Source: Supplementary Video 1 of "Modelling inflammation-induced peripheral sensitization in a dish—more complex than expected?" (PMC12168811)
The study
The authors differentiate human induced pluripotent stem cells into sensory neurons in culture and test, with calcium imaging, patch clamping and RNA sequencing, what a mixture of inflammatory mediators does to them. They also introduce a new stem cell line carrying a calcium sensor.

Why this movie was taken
It is part of the basic description of the new line (UKBi013-A-GCaMP6f, "UKB", male donor), not of the inflammatory treatment. The cells carry GCaMP6f (shown in grey, brighter when calcium rises), excited at 488 nm, 10x air objective, room temperature, under continuous perfusion. Labels at top left name the solution, from "Baseline" to "Wash after 50mM KCl". The text links the video to veratridine, a sodium channel modulator; 50 mM KCl is the depolarising positive control. The related figure used 82-day-old neurons and three veratridine concentrations; whether this recording matches exactly is unsure. Single panel; no scale bar or clock in the frames supplied. Methods imply roughly 1.5 s per original frame; movie frames may be repeated.

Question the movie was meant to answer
How does the calcium signal of individual cells behave over time under each solution, and does it differ between cells?

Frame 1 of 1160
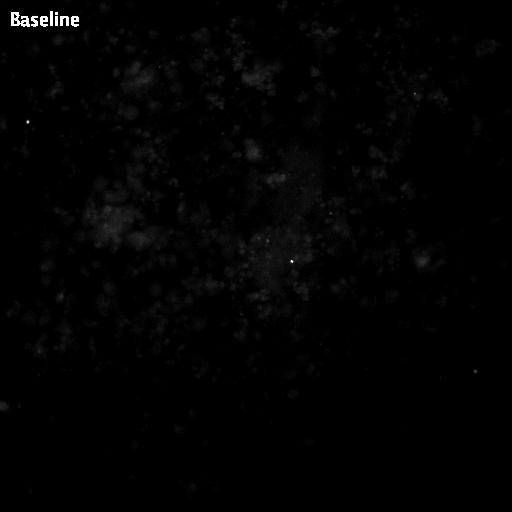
These human stem cell-derived sensory neurons are at rest, with cytosolic calcium apparently low. GCaMP6f only faintly outlines rounded cell bodies, some packed into hazy, ganglion-like clumps and others scattered between them. Neurites cannot be made out, probably because they hold too little dim sensor to resolve at this magnification.

In sensory neurons generally, pumps and exchangers keep resting calcium near 100 nM, below the range where GCaMP6f brightens strongly. Depolarisation opens voltage-gated sodium channels, the membrane fires, and voltage-gated calcium channels admit calcium that the sensor reports, more slowly than the spikes themselves. Veratridine holds sodium channels open by impeding their inactivation, so a response to it would depend on which sodium channels a cell expresses and how well it repolarises. 50 mM KCl bypasses that step: it shifts the potassium equilibrium potential and depolarises the membrane directly, showing which cells have working calcium channels and sensor.

The clumps are somewhat brighter than isolated cells, but stacked cells, uneven sensor expression or autofluorescence could explain this as well as higher resting calcium. The few pinpoint bright spots are much smaller than the cell bodies and are probably debris, not active neurons. One frame cannot exclude spontaneous firing; later baseline frames must test that.

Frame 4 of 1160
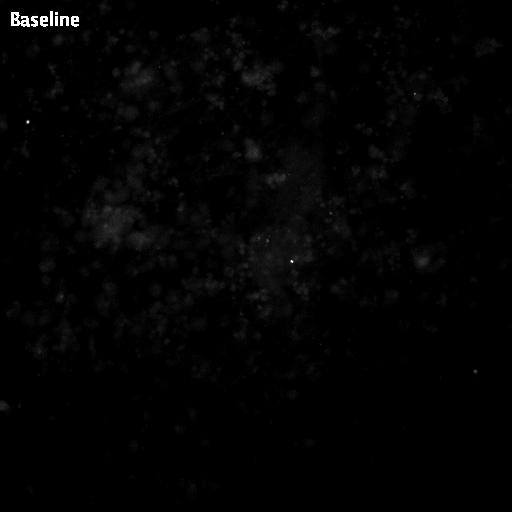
The neurons stay at rest: no cell body or clump brightens beyond frame-to-frame flicker, so none shows a detectable calcium rise over this interval, at most a few seconds if each movie frame is a separate exposure. The clumps keep their slightly higher signal without fluctuating, which fits stacked cells or uneven sensor content better than ongoing bursts, though steadily higher resting calcium remains possible. The pinpoint spots are just as constant, as expected of debris.

This quiet has limits. GCaMP6f generally responds weakly to single action potentials, and its signal fades within about a second or so, somewhat slower at room temperature. With sampling near 1.5 s, an isolated spike could pass unseen, whereas sustained firing in a cell with enough sensor should raise its signal over successive frames. The cells therefore probably lack strong repetitive firing here, but a longer baseline is needed to judge rare spontaneous activity.

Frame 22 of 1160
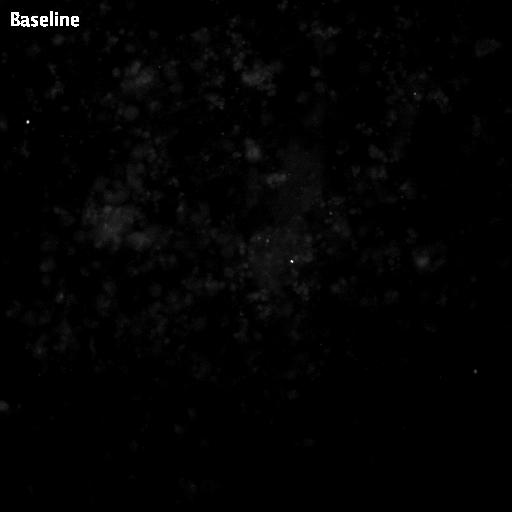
The neurons remain at rest: through eighteen more movie frames, up to about 27 s if each is a separate exposure, no cell body or clump shows a rise that stands out from flicker. This strengthens the earlier reading that sustained repetitive firing is absent from cells with enough sensor to report it. Rare single spikes, or activity in the dimmest cells, could still go undetected.

Such silence is common in sensory neurons, which in the body mostly wait for a stimulus at their endings. Potassium leak probably holds these membranes below the threshold for sodium channel opening, and room temperature may also affect excitability. The cells also show no visible calcium response to the continuous perfusion, so flow alone does not appear to be driving them. The steady signal gives each cell a usable reference level against which a later response can be judged.

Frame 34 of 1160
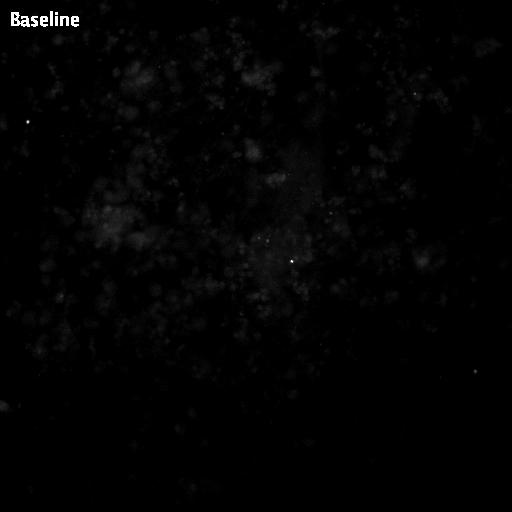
The neurons remain quiescent: over twelve more movie frames, at most about 18 s, neither the clumps nor the scattered cell bodies show a calcium rise larger than flicker. With the earlier frames, this makes up to roughly 50 s of baseline without a detectable transient.

The cells also show no progressive drift upward, so the small calcium leak into the cytosol is probably matched by extrusion through plasma membrane pumps and exchangers and by uptake into the endoplasmic reticulum. A slow climb would have suggested membrane damage or failing calcium control; its absence argues against widespread deterioration, although dead or sensor-poor cells could also look dim and steady. No shared rise spreads through a clump either, so there is no sign of coordinated activity among its cells at rest. Whether the quiet cells are excitable cannot be judged until they are stimulated.

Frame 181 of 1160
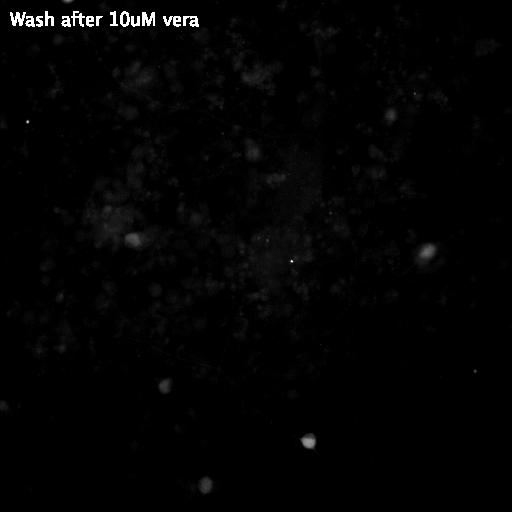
A small subset of the neurons has responded to 10 µM veratridine with a cytosolic calcium rise, while most cells stay at rest. The baseline stayed quiet for about 60 movie frames into the drug; five cells then rose before the wash label. The brightest responder joined only after it, going from undetectable to its peak within about two frames, at most about 3 s. Most signals are still high or growing, but one upper cell cycles up and down, and a lower one dips and rises again.

The delay probably combines solution exchange with veratridine's preference, known from other work, for open sodium channels, which are rare in silent cells. Persistent sodium current would then depolarise the membrane and open calcium channels; sodium loading could also reverse the sodium-calcium exchanger. Cycling cells must repolarise between rises, probably through potassium currents. The abrupt joiner fits a membrane crossing threshold while residual drug remained.

Staggered onsets in widely separated cells suggest individual thresholds rather than a spreading wave. Some strong responders were almost invisible at rest, so dimness did not mean too little sensor. Silent cells may lack suitable sodium channels, need more drug, or be non-neuronal or dead; KCl should help separate these.

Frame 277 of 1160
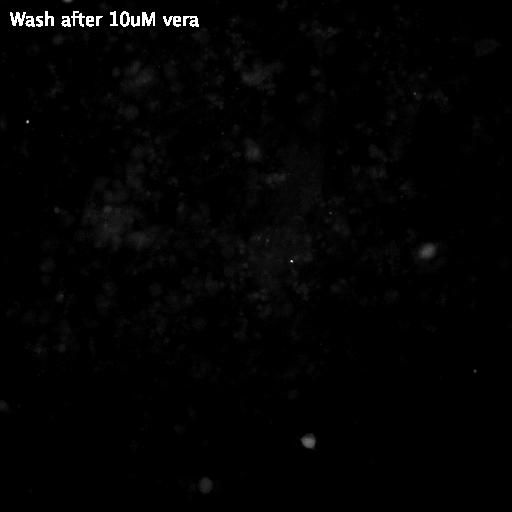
The responding neurons are now clearing calcium during the wash, but along very different time courses. One isolated cell, one at a clump edge and the cycling cell in the upper field, after one last and highest peak, fall back to near rest, each within at most about 30 s once its final drop begins. Three others, including the two brightest, stay raised after up to 144 s: the brightest declines steadily by more than a third, while another drops early and then holds level. Three previously quiet cells rise weakly early in the wash and recover within a few tens of seconds, so residual drug probably still reached their thresholds.

Steep recovery probably follows repolarisation: as veratridine leaves, potassium currents overcome the shrinking sodium current, calcium channels close, and pumps quickly empty the cytosol. The slow cells may keep a persistent sodium current, remain sodium-loaded, or release calcium stored in mitochondria. In mouse sensory neurons, rapid, intermediate, slow and oscillatory veratridine profiles have been linked to neuronal subtypes (PMC5364547), but drug access could also contribute here. Most neighbours of the responders stay quiet, further supporting cell-autonomous responses.

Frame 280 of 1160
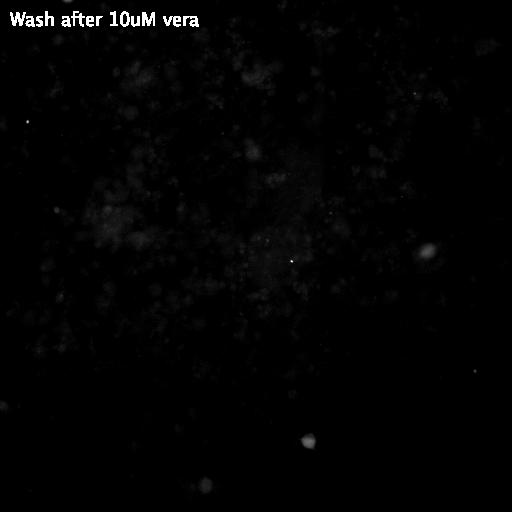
The system barely changes over these three movie frames, at most about 5 s: two of the slow responders hold level within flicker, while the dimmest of the three goes on fading. No further cell rises and none shows the steep recovery seen in the faster cells.

GCaMP6f normally releases calcium within a second or so, somewhat more slowly at room temperature, so the sensor itself is unlikely to be holding these signals up. Calcium in the two steady cell bodies is probably still elevated, with continued entry or mitochondrial release nearly balancing extrusion; in the fading one, extrusion is slowly winning. The steadiness does not tell us which source dominates. The cells that recovered earlier remain near rest, so whatever veratridine is left is not visibly re-exciting them.

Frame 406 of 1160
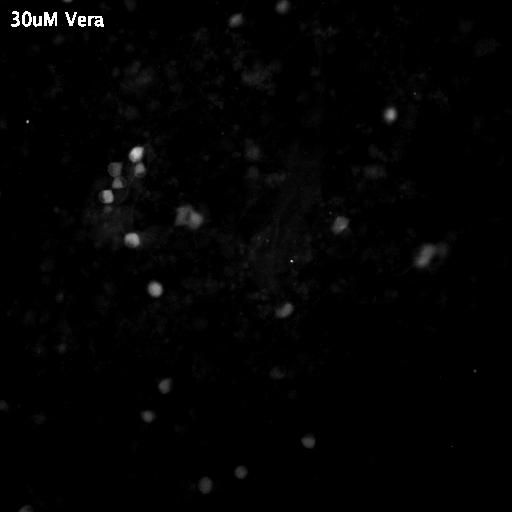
The neurons now respond in much larger numbers: raising veratridine to 30 µM brings about twenty-five cells above rest. One of the three slow responders first recovered during the late wash, then was the first to rise again, about 35 movie frames after the label changed, so its calcium control and excitability survived. The others that had recovered from 10 µM follow over roughly the next 25 frames. Most cells silent at 10 µM join only after that, in a burst over the last dozen or so frames, at most about 20 s.

The most sensitive cells thus lead again, which suggests stable thresholds met in turn as drug builds up. Many cells silent at 10 µM probably had usable sodium channels and sensor but needed more modified channels for sodium current to overcome potassium leak. Residual drug or sodium from the first dose may also have primed the early ones.

Several touching cells at a clump's edge rise in the same window, so local coupling is possible, but distant isolated cells join too, favouring a shared drug stimulus. Of the two cells still raised, one stays level and the brightest keeps dimming rather than rising, perhaps because its sodium or calcium channels are inactivated, or because clearance still exceeds entry. Most visible cells remain quiet.

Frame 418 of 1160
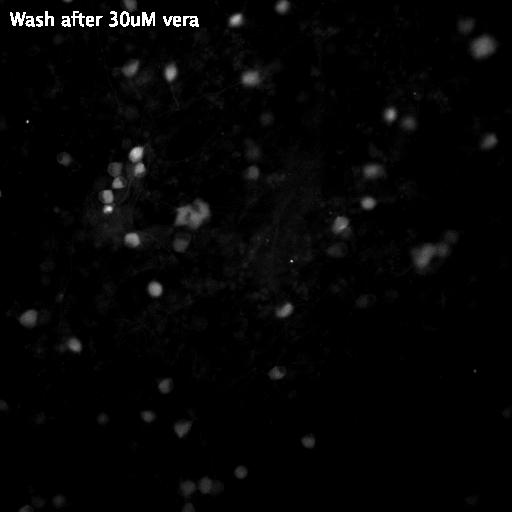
The neurons are still being recruited: the number raised above rest roughly doubles to about fifty or more in twelve movie frames, at most about 18 s, and no responder clearly recovers. Several join only around or after the wash label, probably because 30 µM veratridine still surrounds them during solution exchange and modified sodium channels keep accumulating.

One isolated cell goes from barely visible to bright within four frames, whereas others climb over eight or more. The abrupt rise suggests a membrane crossing threshold, with sodium channel opening reinforcing depolarisation; slower cells may have less sodium current or calcium entry. Earlier responders mostly hold a plateau, probably with calcium entry and extrusion nearly balanced.

Newcomers appear all over the field in no spatial order, again favouring individual thresholds, although cells in one cluster light up successively. Thin processes now show beside two of the active cell bodies, so some neurites can be resolved once calcium brightens their sensor, consistent with neuronal identity.

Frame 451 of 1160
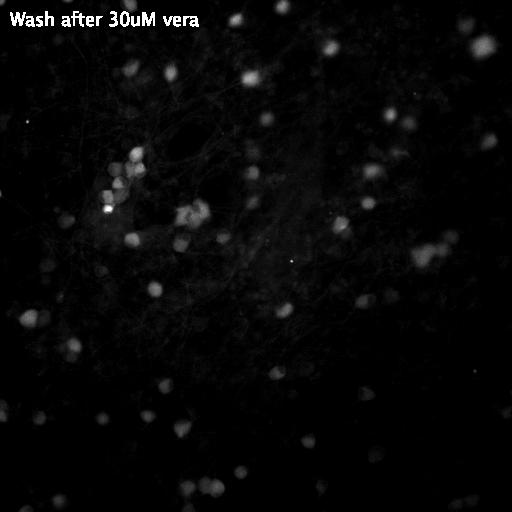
The neurons are still being recruited during the wash, while a few already clear calcium or cycle. Most earlier responders hold their plateau over these 33 movie frames, at most about 50 s. Several cells join late, including an isolated one that turns bright within about five frames, so enough veratridine, or persistently modified channels, probably remains to push them past threshold.

At least four cells, two just below the central clump and the others elsewhere in the field, brighten, fade to near rest and start to brighten again, with 24 to 36 frames between onsets, while one dim cell beside the elongated cluster recovers. Repeated rises suggest alternating depolarisation and repolarisation, perhaps with calcium-activated potassium channels ending each episode before modified sodium channels restart it. Mouse sensory neurons also show oscillatory veratridine responses, in about half of responders (PMC5364547).

A fine neurite meshwork emerges gradually and remains visible, so calcium has probably risen in axons too, through their own channels or spikes arriving from cell bodies. Steady pinpoint debris argues against a focus shift. Neurites rise together across a wide area, but cell bodies do not synchronise.

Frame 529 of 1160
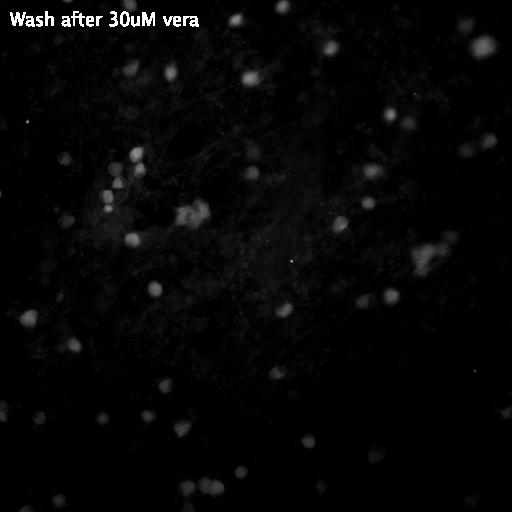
The neurons finish recruiting and then turn to recovery, though most responders keep their calcium raised over these 78 movie frames, at most about 117 s. The number of active cells still grows for about 14 frames, and then around twenty cells fall back. Many of these are brief responders: cells beside the central clump brighten at different moments, then fall quiet within about 26 frames, and two members of the elongated cluster also recover. Veratridine washout has probably left too little persistent sodium current in these cells to restart the cycle.

The brightest cell, the small one at the end of the elongated cluster, holds its plateau for about 54 frames, then falls to about a third of its peak over the last 24. A late fall fits repolarisation once potassium current overtakes inward current, although a slow mitochondrial calcium store running empty could look similar. Among the late starters, one stays bright, another rises and already fades, and one on the far side rises, dips and rises again about 60 frames after the wash label, so the drug effect outlasts the start of washing by up to about 90 s.

The neurite meshwork peaks with the recruitment and then dims, probably as axonal firing or calcium entry wanes. Neighbours within one cluster part ways, so recovery, like onset, appears largely cell-autonomous.

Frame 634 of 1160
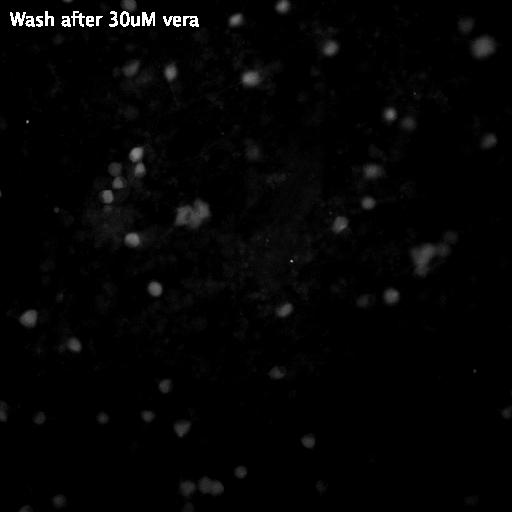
The neurons have stopped recruiting newcomers, and a minority now recover while most responders hold their calcium high over these 105 movie frames, at most about 158 s. The small bright cell at the end of the elongated cluster completes the fall it had begun earlier, reaching near rest in about 30 frames; from near plateau to a tenth of peak its whole decay takes about 40. Two dim cells beside that cluster fall to near rest within about 20 frames. A cell beyond the central clump stays raised for at least 35 frames, then fades over roughly another 35. The elongated cluster's other active members stay bright, so recovery still goes cell by cell.

The neurite meshwork fades progressively until little remains, while cell bodies stay bright. Thin processes, with high surface-to-volume ratio, can extrude calcium quickly once entry stops. The persistent cell bodies may be depolarised without spiking, so that little activity reaches their axons. Lipophilic veratridine could leave membranes slowly, and sodium loading or mitochondrial release could also sustain them.

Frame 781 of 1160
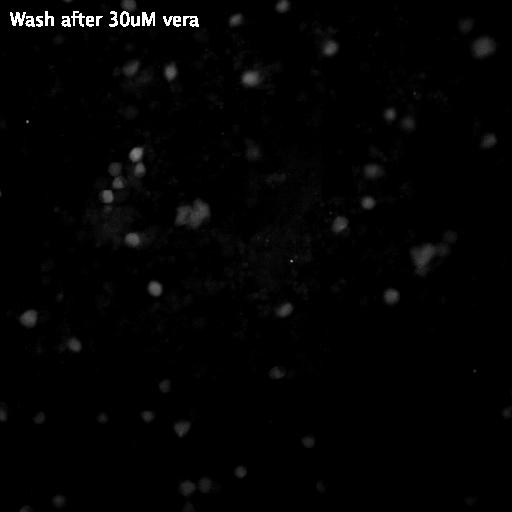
The neurons have settled into a long plateau: over these 147 movie frames, at most about 220 s, nearly all remaining responders keep calcium raised, and no clear newcomer appears. Most sink only by about a sixth, but a few lose about two fifths of their signal while staying active. Two cells recover fully. A dim cell beside a brighter isolated one fades to near rest by about the middle of the interval, whereas one member of a small group at the field's edge declines steadily throughout and reaches rest only near its end, leaving its touching neighbour active. Recovery thus remains cell-autonomous.

This persistence far outlasts GCaMP6f's own decay, so these cells probably still have calcium entry or mitochondrial release balancing extrusion. Lingering veratridine could hold them depolarised; sodium overload could also weaken or reverse sodium-calcium exchange. It need not mean injury: one class of mouse sensory neuron takes 15–40 min to recover from veratridine (PMC5364547). A plateau alone does not show whether a cell can repolarise. Part of the shared dimming is probably sensor bleaching, because inert debris fades as well, though by less. Neurites stay near rest, so there is no sign of renewed axonal activity.

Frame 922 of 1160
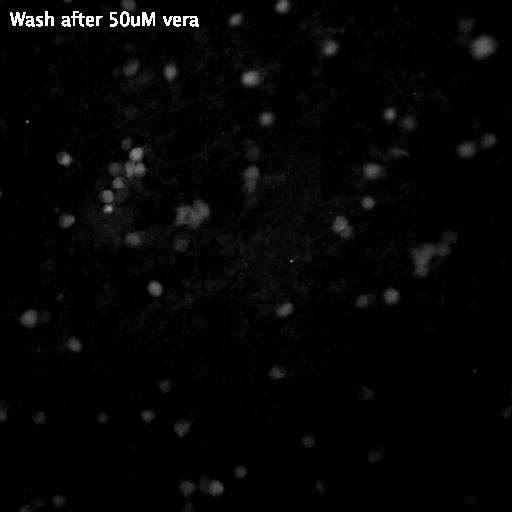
The neurons enter a third wave under 50 µM veratridine, but it is almost entirely a second recruitment of the same cells. No neuron clearly joins for at least 47 movie frames after the label change. A few rise by 24 frames later, then most of about eighteen join within the next 23, at most about 35 s. All but one had already risen under 30 µM and recovered. A similar lag at 30 µM suggests that solution exchange and gradual build-up of modified channels set the shared timing.

The small cell at the end of the elongated cluster is among them and becomes bright again, so it had kept its calcium control and excitability. The near absence of first-time responders suggests that 30 µM had already reached most cells with enough susceptible sodium current.

The existing plateaus were not at a ceiling. Nearly half of these cells brighten by more than a fifth, and a few, including the large cell at the far edge, by more than half, so their sensor was not saturated and some channels could still be recruited. Others gain little, perhaps through inactivated sodium or calcium channels, and the cell at the left clump's edge begins to decline. The neurite meshwork faintly reappears with the late recruitment, consistent with renewed axonal firing or calcium entry.

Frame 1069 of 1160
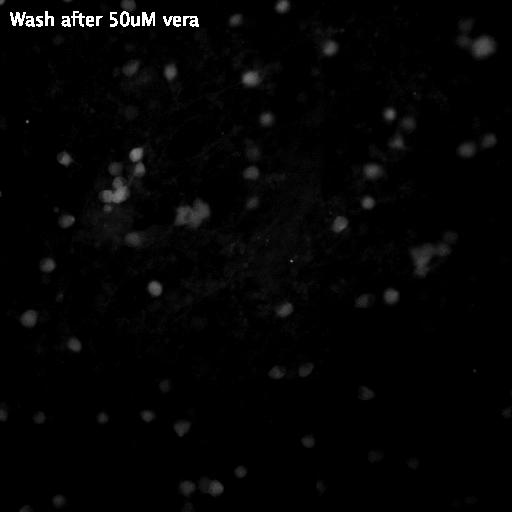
The neurons finish recruiting early in the 50 µM wash, then split into brief responders and sustained plateaus. Within 25 movie frames (at most about 37 s) more cells join, again mostly ones seen under 30 µM, including one in the elongated cluster that stays bright. Three cells below the central clump and one touching a bright upper neuron are raised only briefly, back near rest within another 24 frames, so their potassium currents and calcium extrusion probably still overcome the sodium current. One cell just below the clump repeats the two brief rises it made after 30 µM, with nearly the same spacing. Other cells change: several that were only briefly raised after 30 µM, such as the small one beside the large cell at the far edge, now stay up.

The small cell at the elongated cluster's end brightens strongly, then decays to a tenth of its peak over about 64 frames, against about 42 after 30 µM. Response length is thus reproducible in some cells and extended in others, perhaps because larger sodium or mitochondrial calcium loads, or slower drug removal, weigh more in those. Neurites brighten with the early peak, then fade while most cell bodies hold their plateaus, consistent with depolarised somata sending little activity into axons.

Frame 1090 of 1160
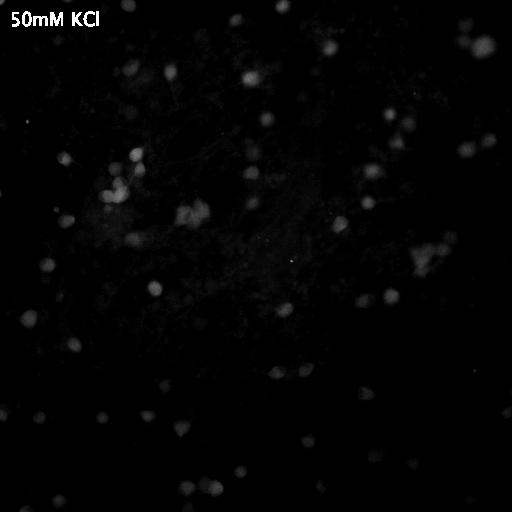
The neurons have not visibly answered 50 mM KCl yet: in the 14 or so movie frames since the label changed (at most about 21 s), plateau cells hold steady, quiet cells stay dark and the neurite meshwork does not brighten. The high-potassium solution has probably not reached them in full. Veratridine recruitment also lagged its labels, by about 35 to 60 frames, although part of that delay could belong to the drug's action. It is therefore too early to call the silent cells unresponsive.

Two small changes stand out. The small cell at the elongated cluster's end keeps fading toward rest, so its calcium extrusion still outpaces entry. A tiny rounded body beside an active neuron to the left of that cluster brightens within about three frames, then already fades over the next ten. It is less than half as wide as a cell body, so it could be a neurite swelling or a very small cell. It had flashed in the same abrupt-then-fading way during the 10 µM wash and around the start of 50 µM, so this flash probably reflects its own intermittent activity rather than the first potassium.

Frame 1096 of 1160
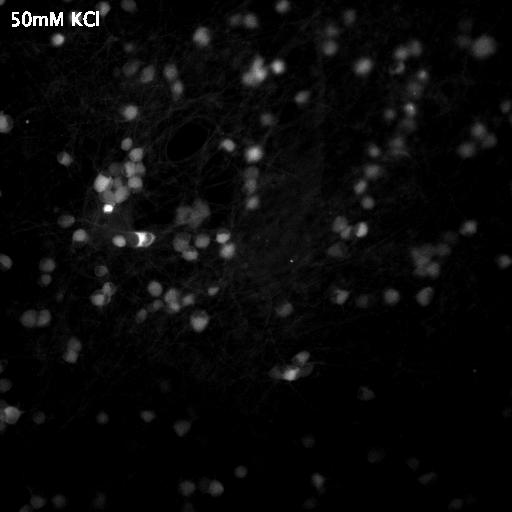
The neurons now answer 50 mM KCl: at least fifty dark cells raise cytosolic calcium between the second and sixth frames of this interval, within at most about 8 s. The first to rise are cells that had answered veratridine and then recovered. On average they lead the cells that veratridine never visibly raised by about two frames (3 s or less), even where the two are close neighbours. Position matters little; at most a weak left-to-right gradient remains. Order is therefore set mainly by each cell's excitability, or by veratridine-modified channels still bringing it nearer threshold, rather than by a potassium front. The response starts about 16 frames after the label, against 35 to 60 for veratridine, suggesting that part of the earlier lag belonged to drug action.

Most newcomers had shown no veratridine response at any dose. They have working calcium channels and sensor, so they probably lacked enough susceptible sodium current. The small cell at the elongated cluster's end rebounds to become one of the brightest, showing its calcium control was intact.

Plateau cells gain little and a few dim, perhaps through calcium-channel inactivation. The neurite meshwork brightens sharply, as expected when axons depolarise directly. The tiny body beside the left neuron stays dark, so potassium does not raise its calcium visibly.

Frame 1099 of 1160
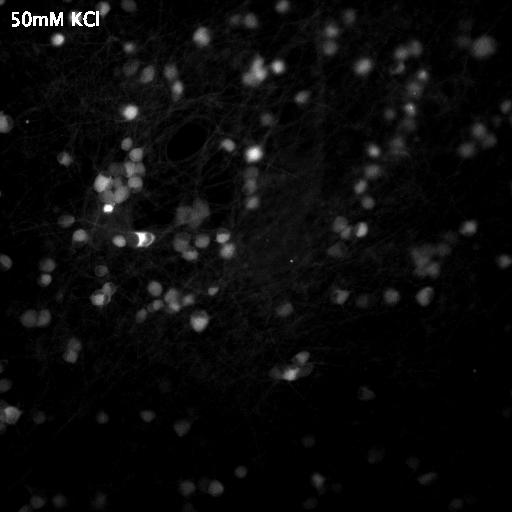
The KCl response is passing from mass recruitment to its peak: over these three movie frames, at most about 5 s, most neurons hold the calcium they have just gained, while a minority climb further. An isolated cell above the left clump and the top cell of the short column right of it brighten clearly, as does a small, previously dim cell near the upper edge. A few others across the field follow, with no spatial order.

These stragglers are almost all cells that veratridine had not raised, so they probably need more depolarisation, or admit calcium more slowly through their channels; slightly later potassium arrival could add to this. The lower cell of a touching pair at the left brightens while its partner does not, so the response still differs between neighbours that should share nearly the same solution.

The neurite meshwork stays visible and is still brightening, consistent with axons still being depolarised. Most plateau cells barely change, but an upper one that was among the first to answer 10 µM veratridine is now dimming, which sensor saturation cannot explain; inactivation of its calcium channels might. No widespread recovery has begun.

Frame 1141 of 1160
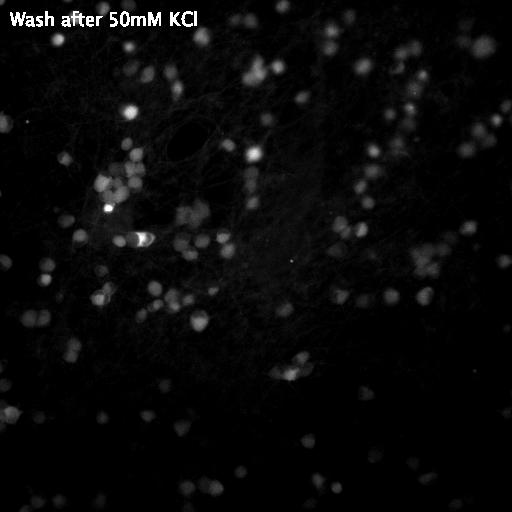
Most of the neurons' cell bodies hold their KCl calcium load through these 42 movie frames, at most about 63 s, while their neurites begin to recover. The meshwork stays visible for at least 14 frames after the wash label has appeared, then loses roughly a quarter of its remaining calcium signal within about eight. That delay resembles the roughly 16-frame lag before KCl acted, so potassium is probably only now leaving. As axons repolarise, their calcium channels should close, and their high surface-to-volume ratio favours quick extrusion.

Some plateau cells do the opposite. About a quarter of those left raised by veratridine dim by more than a tenth while KCl acts. Three of the first to answer 10 µM lose a third to a half, including the isolated upper cell and the former brightest one. These three brighten again as the neurites dim, while their neighbours do not follow. Strong depolarisation probably inactivates the channels feeding their plateau, and potassium removal lets them reopen. This suggests that these plateaus are actively fed by calcium entry rather than left over from failed clearance.

A few stragglers still brighten, including one small cell near the right edge and others in the lower field. They have working calcium channels and sensor, but respond late, perhaps through a higher threshold. No widespread somatic recovery has begun.

